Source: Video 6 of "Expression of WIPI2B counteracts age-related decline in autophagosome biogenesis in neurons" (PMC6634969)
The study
The authors culture dorsal root ganglion (DRG) neurons from mice of several ages for 2 days and film live distal axons by spinning-disk confocal microscopy, to ask whether and how autophagosome formation changes with age.

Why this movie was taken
It is part of the two-colour imaging used to follow individual autophagosome formation events. It shows the distal neurite of one DRG neuron from an aged mouse (16–17 months) carrying the GFP-LC3B transgene and transfected with mCherry-ATG5. LC3B labels autophagosomes, with a diffuse cytoplasmic background; ATG5 belongs to the complex needed to attach lipid to LC3. Top: GFP-LC3B (grey). Middle: mCherry-ATG5 (grey). Bottom: merge, LC3B green, ATG5 red. Arrowheads drawn by the authors in the merge follow two puncta (one solid, one outlined); arrowhead colour gives the colocalization state of the punctum. Retrograde (towards the cell body) is to the right. One frame every 3 s for 10 min; clock in min:s. Scale bar 2 µm.

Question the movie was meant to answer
How do the ATG5 and LC3B signals at individual puncta in this neurite behave over time?

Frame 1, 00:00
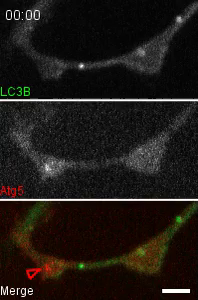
This thin distal neurite with two swellings is building autophagosomes, and the two markers report different steps. From work in yeast, cell lines and young neurons, ATG5, coupled to ATG12 and bound to ATG16L1, sits on the growing isolation membrane and directs attachment of LC3 to phosphatidylethanolamine. LC3 therefore normally joins an ATG5 site within minutes. ATG5 leaves as the membrane closes, while LC3 stays on the finished autophagosome, which dynein then carries toward the soma. The movie asks whether puncta in an aged neuron follow that sequence: whether ATG5 sites gain LC3B, and whether they then shed ATG5.

At the start, ATG5 is concentrated in one focus in the more distal swelling, marked by the outlined arrowhead, where LC3B shows only its diffuse cytosolic pool. This could be an early isolation membrane before detectable LC3 lipidation, a stalled site, or a cluster of overexpressed ATG5; one frame cannot separate these. Three LC3B puncta lie closer to the soma. Those in the thin segment between the swellings and in the neurite beyond the proximal swelling have no ATG5 focus, so they are probably autophagosomes already past the ATG5 stage, although LC3B aggregates would look similar. The one in the proximal swelling overlaps a faint ATG5 enrichment, barely above the swelling's background, so it could be younger.

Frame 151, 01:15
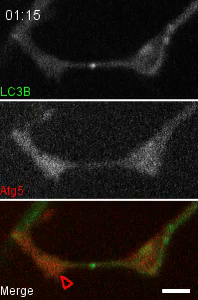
The ATG5 site in the distal swelling has not recruited detectable LC3B during its first 75 s. The ATG5 focus shifts about within the swelling and loses contrast, ending barely distinct from the diffuse ATG5 around it. A small LC3B focus does appear in that swelling at 00:06, but about 0.6 µm from the ATG5 site, and it slips out through the neck toward the soma by 00:12. The fading does not show normal ATG5 release, because no LC3B-positive membrane has formed there; dispersal, movement out of focus or bleaching are alternatives.

The proximal swelling offers a better, if brief, candidate for LC3 lipidation. Its LC3B resolves into two foci by 00:09, and the more distal one coincides with an ATG5 focus, clear at 00:09, 00:15 and 00:21. By 00:24 both markers are lost there, so the structure probably left focus; the LC3B that remains along the swelling's edge has no ATG5 focus.

The brighter LC3B puncta make short, bidirectional excursions. The one between the swellings holds still, moves about 1.4 µm toward the soma, then slips partly back, with a dim companion just distal to it at 00:51–00:57, probably the focus that left the distal swelling. The most proximal one drifts about 1 µm distally. Probably opposing motors or tethering hold them back, with some movement from the neurite changing shape.

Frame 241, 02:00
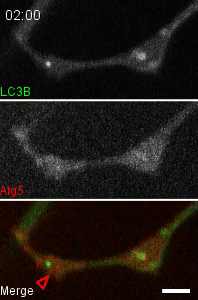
The distal swelling has received an LC3B punctum from elsewhere in the neurite; its ATG5 site has not made one. The autophagosome-like punctum between the swellings inches toward the soma, then reverses: between 01:36 and 01:39 it runs about 2.4 µm distally (0.8 µm/s), then slows over the last 0.9 µm and reaches the swelling by 01:45. So fast and directed a run suggests kinesin transport along microtubules rather than diffusion. It then stays in the swelling. The ATG5 focus there, clearer again around 01:45–01:51, lies about 0.6–0.7 µm away, so this is proximity, not LC3B recruitment. A second, fainter LC3B focus enters the swelling from the more distal neurite at 01:42–01:57, so LC3B structures arrive from both sides.

In the proximal swelling, the diffuse LC3B patch resolves by 01:42 into a bright, broad focus that persists, with a weak ATG5 enrichment at the same place, strongest at 01:51–01:54. This again raises the possibility of LC3 lipidation on a growing isolation membrane. An existing LC3B structure rising into focus, or ATG5 variation in this thick region, could look the same.

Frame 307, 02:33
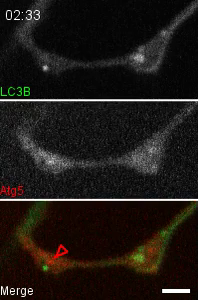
The distal swelling still holds LC3B and ATG5 on separate structures, so the ATG5 site has gone two and a half minutes without recruiting detectable LC3B. The LC3B punctum moves about 0.75 µm farther distally by 02:15, then slips back as the swelling changes shape, ending at its edge. Part of this movement is probably the neurite deforming rather than motor transport. The fainter LC3B focus that came in from the distal neurite lingers in the swelling at 02:12–02:24, about 0.4–0.8 µm from the brightest ATG5, and is then lost. The ATG5 focus becomes compact again from about 02:24 and remains roughly 0.6 µm from the bright punctum. Its return shows that the earlier fading was not lasting loss of ATG5. A stalled site or a cluster of overexpressed ATG5 becomes more plausible, but slow LC3B recruitment remains possible.

In the proximal swelling, the LC3B focus becomes broader and lobed, perhaps because neighbouring LC3B structures gather or one changes orientation. The weak ATG5 enrichment does not stay with it: by 02:33 the brightest ATG5 lies about 1 µm away, toward the soma. This weakens the earlier suggestion of LC3 lipidation on a growing membrane there.

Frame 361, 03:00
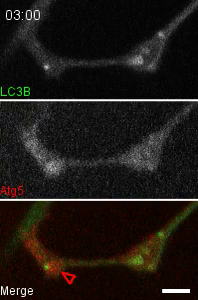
The distal swelling still keeps LC3B and ATG5 on separate structures, three minutes into the movie. The LC3B punctum, probably an autophagosome, stays at the swelling's edge with little net movement, so its earlier distal run has given way to a pause, perhaps from tethering or balanced motors. The ATG5 focus is compact at 02:36, loses contrast by 02:45, then returns as a broader patch in the reshaped swelling by 03:00. Its centre is half a micrometre or more from the punctum until 02:51 and comes within about 0.3 µm by 03:00; because the punctum arrived already LC3B-positive, crowding explains the overlap better than LC3B recruitment. The broadening could be clustering of ATG5 or more cytoplasm in a thicker spot, rather than a growing membrane.

In the proximal swelling, the LC3B focus rounds up, then elongates again, while smaller LC3B foci become clearer, including one at the somal exit. Weak ATG5 enrichment overlaps the main focus at 02:42 and 02:51 but is not distinct at 03:00. Such brief, weak overlap leaves LC3 lipidation there possible but unproven.

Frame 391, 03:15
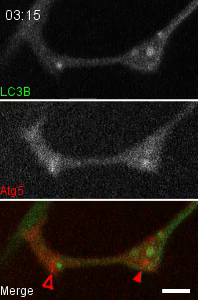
The proximal swelling now forms a second ATG5 site, and it appears without LC3B. ATG5 enrichment is barely above background at 03:12, where the solid arrowhead first appears, and becomes a compact focus by 03:15. Local assembly of the ATG5 complex on an early isolation membrane would fit, though a cluster rising into focus would too. The main LC3B structure had already jumped about 1 µm toward the soma side between 03:03 and 03:06, probably by motor transport or swelling deformation. It lies about 0.9 µm from the new site, so the two look like separate structures.

In the distal swelling, the LC3B punctum moves about 1 µm toward the soma, mostly after 03:06, and passes the ATG5 site. Their signals briefly overlap around 03:12, then sit about half a micrometre apart on the opposite side. LC3B thus leaves while ATG5 stays, which supports chance proximity; the ATG5 site still has no LC3B of its own.

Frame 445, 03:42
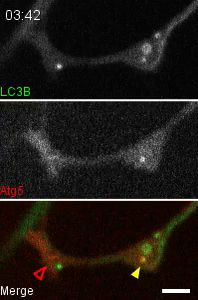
The new ATG5 site in the proximal swelling now carries LC3B, making it the clearest in this neurite so far to look like LC3 lipidation on a growing isolation membrane. The authors score colocalization from 03:21, but LC3B there is at most barely above the cytosolic pool until about 03:39, and ATG5 itself fades around 03:27. By 03:42 both are compact foci within about 0.1 µm of each other, while the larger LC3B structure stays separate, about 0.7 µm away. LC3B thus follows ATG5 by roughly 10–30 s, quick compared with the minutes reported in younger neurons. That makes two alternatives worth keeping: the membrane may have been older and risen into focus, or the smaller LC3B focus nearby, lost after 03:24, may have moved there. Persistent overlap would favour recruitment.

The distal ATG5 site instead fluctuates, condensing at 03:39 and dispersing again by 03:42 without gaining LC3B, as it has done before. The LC3B punctum beside it barely moves, so it is probably still paused or tethered.

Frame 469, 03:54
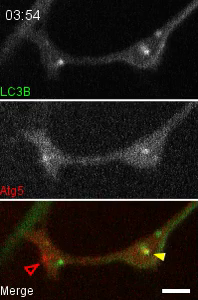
The ATG5 site in the proximal swelling keeps its LC3B and the two move together, which strengthens the case that both are on one growing isolation membrane. The pair shifts about 0.6 µm toward the larger LC3B structure, unevenly, with a brief step back at 03:51. By 03:54 its LC3B focus is compact, still coincident with ATG5, and brighter than the larger structure beside it. Continued LC3 lipidation would explain the gain, but the neighbour's signal may add to it because the two now touch. The arrival could be chance crowding or the start of fusion, and nothing yet shows merging.

The larger structure looks ring-like through 03:48, with LC3B around a dimmer centre. This favours a true autophagosome over an aggregate; the ring is lost by 03:54, perhaps through tilting or a focus change.

In the distal swelling, ATG5 condenses again by 03:51–03:54, still without LC3B and now about 1.1 µm from the LC3B punctum. Its repeated return suggests a persistent site rather than normal ATG5 release.

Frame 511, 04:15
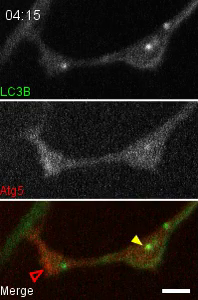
The ATG5-positive, LC3B-positive site in the proximal swelling keeps its LC3B while its ATG5 wanes without disappearing, so it is probably still a growing isolation membrane. At 03:57 it merges optically with the larger LC3B structure, but by 04:03–04:06 they are 0.7–1 µm apart, and ATG5 stays with the smaller LC3B focus. This argues against fusion, so part of the earlier LC3B gain was probably the neighbour's overlapping signal. ATG5 is strong at 04:03 and roughly half as strong from 04:09 to 04:15, still above the swelling's background, while the LC3B focus brightens. A focus shift should dim both markers, so partial ATG5 loss is plausible, though the neighbour may again add LC3B signal.

The proximal swelling also sends a dim LC3B structure distally. It enters the thin segment by 04:03 and advances about 1.1 µm by 04:15 (about 0.1 µm/s), without a matching ATG5 focus; hindered kinesin transport or drag with the cytoplasm would fit. The LC3B punctum at the somal exit creeps about 0.8 µm toward the soma, far slower than sustained dynein transport, and perhaps partly carried by the changing shape of the neurite.

The distal ATG5 site alternates between a compact focus (03:57, 04:09) and diffuse ATG5, still without LC3B of its own.

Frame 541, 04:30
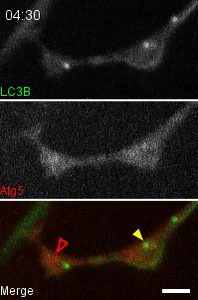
The ATG5-positive, LC3B-positive site in the proximal swelling has not released its ATG5. A compact ATG5 focus stands on the LC3B focus at 04:18, fades, is clear again at 04:27 and is weak at 04:30. LC3B stays compact throughout. The complex probably remains on the isolation membrane, with small changes in focus or orientation and a noisy, weak ATG5 signal making it flicker; rapid exchange of ATG5 is also possible.

In the distal swelling, ATG5 stays patchy and poorly resolved. The authors place the site near the opposite edge at 04:30, but the signal is too diffuse to show whether one structure travelled there. It still has no LC3B of its own, and the neighbouring LC3B punctum barely moves.

In the thin segment, the dim LC3B structure from the proximal swelling moves about another 0.7 µm distally and nearly stalls. The LC3B punctum beyond the proximal swelling advances about 1.1 µm toward the soma by 04:21, then slips back about 0.4 µm, so sustained dynein transport has not taken over.

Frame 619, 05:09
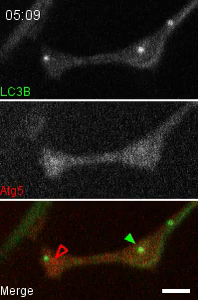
The ATG5-positive, LC3B-positive site in the proximal swelling is now probably shedding its ATG5 while keeping LC3B, but the loss is not complete. From 04:42 its LC3B focus dims and by 04:48 ATG5 is indistinct, so that dip was probably a focus or orientation change. Both return at 04:54. The authors rescore the site as LC3B only from 05:00, when ATG5 drops to background, yet a weak ATG5 focus is back on it at 05:03–05:06 and indistinct again at 05:09, under an LC3B punctum that stays bright. Loss of one marker alone favours release, starting about 1.5 min after LC3B joined. The neighbouring LC3B structure, resolved about 0.5 µm away on the somal side around 04:36, is only a faint shoulder by 05:06, so overlap may add LC3B signal.

In the distal swelling, the LC3B punctum jumps about 1.6 µm distally between 05:00 and 05:03, probably by a brief kinesin run of at least 0.5 µm/s, with some swelling deformation. Diffuse, patchy ATG5 does not follow, again supporting chance proximity.

The dim LC3B structure in the thin segment creeps about 1 µm closer to the distal swelling. A faint ATG5 focus lies on or within 0.3 µm of it at 04:45 and 05:00–05:03, so it may be a mobile isolation membrane, though chance overlap is possible. The LC3B punctum toward the soma makes no net retrograde progress.

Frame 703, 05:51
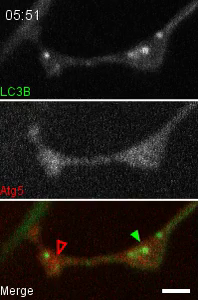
The solid-arrowhead site in the proximal swelling now completes its loss of ATG5. Weak ATG5 is still on its bright LC3B punctum at 05:15 and a distinct focus flickers back at 05:27, so release was not finished when the authors rescored it. From 05:30 ATG5 stays at the level of the surrounding cytoplasm for about 20 s, apart from a one-frame speck at 05:42. Its LC3B persists and the punctum broadens from about 0.4 to 0.5 µm, perhaps because the membrane is still growing.

A dimmer LC3B patch reappears beside this punctum from 05:27, at first toward the soma. The punctum dips about 1 µm distally by 05:33 and returns, and from then on the patch lies on its distal side, forming a lobe about 1 µm away by 05:51, with no ATG5 focus. It is probably the older neighbouring structure coming back into focus, so fusion is unlikely; newly formed LC3B membrane remains possible.

The somal-side punctum creeps about 1.2 µm distally to the swelling's exit by 05:30, then stalls, so retrograde transport still has not taken over.

The dim LC3B structure reaches the distal swelling's neck by 05:12, and a faint LC3B focus lies inside the swelling from 05:27, probably the same structure. ATG5 there is a diffuse patch, and although the two come close around 05:39–05:42, neither forms a distinct matching focus, so recruitment is unsupported.

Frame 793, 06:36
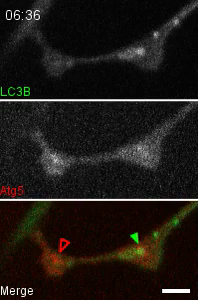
A fast retrograde run now carries an LC3B punctum, probably a closed autophagosome, out of the distal swelling, the first sign in this neurite of sustained transport. It lingers there until 06:21, then by 06:27 has moved about 2.7 µm into the thin segment. By 06:30 it has left that segment, and at 06:36 an extra punctum lies beyond the proximal swelling. If this is the same organelle, it covered about 7 µm in 9 s (0.8 µm/s), typical of dynein. Alternatively, it stopped at the somal exit and displaced the punctum waiting there. Dimmer LC3B foci shuttle in the thin segment as well, one moving about 1.7 µm toward the soma between 05:39 and 06:00.

The distal ATG5 site stays behind and regains a brighter focus at 06:30 and 06:36, still without LC3B. The departure confirms that the two were separate structures and leaves a stalled site or ATG5 cluster the better explanation.

In the proximal swelling, the solid-arrowhead punctum keeps its LC3B beside the broader LC3B patch and widens to nearly 0.6 µm as its peak dims, while the other LC3B puncta stay near 0.3–0.4 µm. Its membrane therefore probably still enlarges, although overlap with the patch may contribute. A faint ATG5 speck at 06:36 lies about 0.3 µm away, too weak and brief to overturn ATG5 release.

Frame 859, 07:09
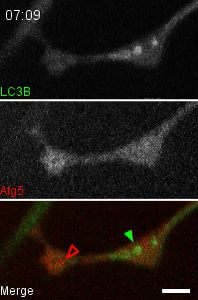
The solid-arrowhead structure in the proximal swelling now looks like an LC3B-lined vesicle that is still enlarging. The faint ATG5 speck at 06:36 is gone by 06:42 and no focus returns, while LC3B stays bright and the punctum ends rounded and slightly ring-like, about 0.6 µm across compared with 0.4 µm two minutes earlier. That makes about a minute and a half largely without ATG5, so release is the best reading; growth continuing afterwards means closure may come later than ATG5 loss. The broader LC3B patch draws out distally, leaving the punctum more distinct and fusion less likely. The punctum barely travels, so ATG5 loss has not led promptly to retrograde transport.

Only the leading somal-side punctum leaves, passing out of view within 6 s, probably on a dynein run. Its neighbour slips about 0.6 µm back into the swelling, partly perhaps as the neurite deforms.

In the distal swelling, ATG5 spreads into a diffuse patch whose marked position shifts from frame to frame. A faint LC3B focus lingers at the neck, clearest around 06:54–06:57, but lacks an ATG5 focus, so recruitment remains unsupported after seven minutes.

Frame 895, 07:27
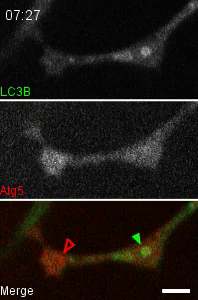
The solid-arrowhead structure in the proximal swelling now resolves as a small LC3B ring and separates from its older LC3B neighbour. It shifts about 0.6 µm toward the soma, mostly after 07:18, and by 07:24 a gap opens between it and the broader LC3B patch, which makes fusion unlikely. By 07:27 its LC3B lies around a dimmer centre, about 0.65–0.7 µm across, as expected for membrane lining a vesicle rather than an aggregate. No ATG5 focus lies on it, so release still holds; the ATG5 speck beside it at 07:18 lasts one frame. Such a small step could be a brief motor pull or swelling deformation rather than sustained transport.

The other somal-side punctum does leave, by stop-and-go transport: it advances about 2.3 µm by 07:18, slips back about 1.3 µm, pauses, then covers about 3 µm by 07:27. Steps near 0.8–1 µm/s fit dynein, with the reversal suggesting opposing kinesin or a tether.

At the distal swelling's neck, a small LC3B focus recurs and is clear at 07:27, but no ATG5 focus matches it. ATG5 remains diffuse within the swelling apart from a brief focus at 07:21, so recruitment there is still unsupported.

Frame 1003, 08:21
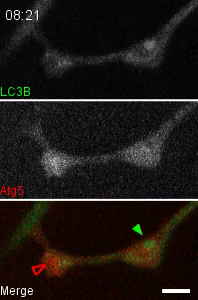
The solid-arrowhead structure in the proximal swelling is now plainly a ring of LC3B, about 0.65–0.7 µm across, from 07:27 until at least 08:12, with no ATG5 focus. This is the appearance expected of an autophagosome or a nearly closed isolation membrane, and it is the end of the growth from a 0.4 µm punctum; its total LC3B does not rise, so the existing signal spreads around a larger vesicle. It shifts about 0.6 µm toward the somal side and the swelling's edge but starts no sustained retrograde run.

The older LC3B patch gives up part of its LC3B to the thin segment. A dim LC3B organelle leaves its distal end at about 08:03 and runs about 2 µm distally by 08:09 (0.35–0.4 µm/s, kinesin-like), then slows at the distal swelling's neck and lies within that swelling by 08:21. The remaining patch draws back toward the soma and fades by 08:12–08:21 without the ring gaining signal, so it has not fused with it.

The distal ATG5 site condenses from 08:09, stays bright through 08:18 and is broader at 08:21, still without LC3B of its own. The incoming LC3B ends about half a micrometre from it, so this is again proximity rather than recruitment. A persistent stalled site or ATG5 cluster remains the best reading after more than eight minutes.

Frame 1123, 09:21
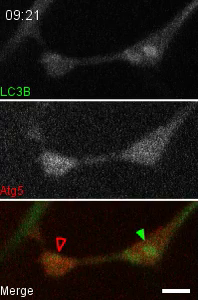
The completed, or nearly completed, autophagosome in the proximal swelling still keeps LC3B without returning to an ATG5-positive state, nearly four minutes after release. It has stopped growing at about 0.7 µm, ring-like in some frames and dimmer than before, and ends only about 0.5 µm inward from the swelling's edge by 09:21, partly as the neurite changes shape, so ATG5 loss has not led to sustained retrograde transport. A faint ATG5 speck nearby at 08:39 does not persist. The older LC3B patch regains a distinct lobe about 1.2 µm distally, so its earlier fading was not fusion and at least partly loss of focus.

In the distal swelling, ATG5 is compact at 08:30, then mostly broad and patchy with brief brighter foci around 08:54. The LC3B that entered comes within about 0.3 µm of the ATG5 focus at 08:30 but is apart again at 08:33 and largely gone by 08:39. The site again outlasts LC3B without recruiting it, supporting stalling or ATG5 clustering. A small LC3B punctum in the somal-side neurite advances about 1 µm toward the soma between 08:51 and 08:54 and is gone by 09:00. It could be that LC3B in retrograde transit, but its path is not visible.

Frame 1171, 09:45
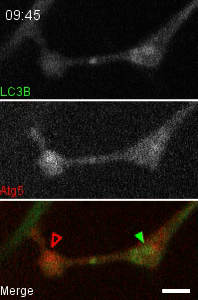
The neurite moves another LC3B-positive organelle, probably an autophagosome, distally through the thin segment. It appears just outside the proximal swelling at 09:36, advances about 1.3 µm by 09:39 (roughly 0.4 µm/s), then creeps only about 0.2 µm by 09:45. A short kinesin run ending in a pause would fit. It probably emerged from the proximal swelling, but its exit is not visible, and the older LC3B patch is still there at 09:39, so that whole patch did not leave. Slight ATG5 signal near it at 09:45 is too close to background to suggest LC3 lipidation.

The solid-arrowhead autophagosome stays in the proximal swelling. Its LC3B is distinct until about 09:42, then blends into the broader patch without a matching ATG5 focus, so ATG5 release holds. Overlap or defocus is likelier than fusion.

In the distal swelling, ATG5 gathers into a focus at 09:24–09:30, loosens through 09:39 and gathers again by 09:45 as the swelling rounds up. Faint LC3B at the swelling's distal edge around 09:33–09:36 is brief and separate, leaving the stalled-site or cluster reading intact.

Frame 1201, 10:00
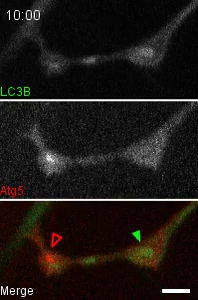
The neurite ends the movie with two marked ATG5 sites that met different fates. In the distal swelling, ATG5 condenses from 09:51 and by 10:00 forms a compact focus as sharp as any in the movie. Faint LC3B also gathers in that swelling, but about 0.6 µm away, so this is again proximity. Ten minutes without LC3B of its own fits a stalled isolation membrane or overexpressed ATG5 cluster, and the late brightness argues against bleaching or normal ATG5 release.

In the proximal swelling, the solid-arrowhead site, which gained LC3B, lost ATG5 and grew into an LC3B ring, has no matching ATG5 focus four and a half minutes after release. Its LC3B is distinct, ring-like again around 09:48, and ends as a broader patch, probably overlapping its older neighbour. It completed the expected marker sequence without starting sustained retrograde transport.

The LC3B organelle in the thin segment stays paused and elongates to about 1 µm by 09:57–10:00, perhaps by stretching or because a second LC3B structure lies beside it.

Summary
The ATG5 complex marks growing isolation membranes and directs LC3 lipidation; ATG5 normally leaves as the membrane closes, while LC3 stays. This neurite contains two marked ATG5 sites with different fates, about 7 µm apart.

The distal swelling's site is present at 00:00 and repeatedly blurs and condenses, ending bright and compact at 10:00 without detectable LC3B of its own. A bright LC3B punctum enters by a kinesin-like run at 01:36–01:45, passes this site around 03:12 and leaves after 06:21. Dimmer LC3B structures also arrive, two from the proximal side (about 04:03–05:27 and 08:03–08:21), and none stays on the ATG5 focus.

The proximal swelling forms a second ATG5 site at 03:12–03:15. It gains LC3B between 03:24 and 03:42, and the markers move together by 03:54. ATG5 flickers, weakens after 05:00 and is lost from about 05:30, while LC3B persists. The LC3B punctum then grows from about 0.4 to 0.65–0.7 µm and resolves as a ring by 07:27. This probable autophagosome stays in the swelling to the end. ATG5 also overlapped other LC3B structures there briefly before 00:24 and more weakly around 01:42–01:54. Other LC3B puncta shuttle in both directions, and several make dynein-like retrograde runs between 06:21 and 07:27.

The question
Partly answered. The two marked sites behave differently. The solid-arrowhead site follows the expected sequence: ATG5 alone (03:15), ATG5 with LC3B (clear from 03:42, flickering to about 05:27), then LC3B alone (05:30 to 10:00), ending as an LC3B ring. The authors score the switches at 03:21 and 05:00; the signal is ambiguous around both. The outlined site remains ATG5-positive without LC3B (00:00, 08:12 and 10:00 are clearest): LC3B is not enriched where its ATG5 is brightest. That fits a stalled isolation membrane. An overexpressed ATG5 cluster would look similar, and its ATG5 is often too diffuse (04:30, 07:27) to prove that one structure persisted. One aged neurite cannot show that stalling is more common with age; that needs counts across neurons and ages.

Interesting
1. *One neurite supports both fates.* LC3B joins one site while another, 7 µm away, fails. The cytoplasm therefore can lipidate LC3, so the distal defect may be local, such as missing membrane supply or ATG16L1 recruitment, which WIPI2 mediates in other cells (PMC4104028). Moderate confidence. Test: image WIPI2, ATG16L1 and ATG9 at both kinds of site, or add WIPI2.

2. *Distal ATG5 repeatedly disperses and condenses.* It could exchange with the cytosol, or the structure could tilt and leave focus. Low confidence in exchange. Test: photobleach the focus and measure recovery, with fast z-stacks; use endogenously tagged ATG5 and correlative electron microscopy to tell membrane from cluster.

3. *Growth outlasts ATG5, and transport does not follow.* The solid-arrowhead structure widens for about two minutes after its ATG5 is lost, while other LC3B puncta keep their size, and it then stays while others leave. Membrane may still be added with too little ATG5 to see, or the vesicle may swell by fusing with endosomes; closure or dynein recruitment may be late. How axonal autophagosomes switch to retrograde transport is poorly understood, with endosome fusion and JIP1 implicated (PMC10778363). High confidence in the growth and the pause, low in the cause. Test: add closure, LAMP1 and dynein-adaptor markers, and follow it for longer.

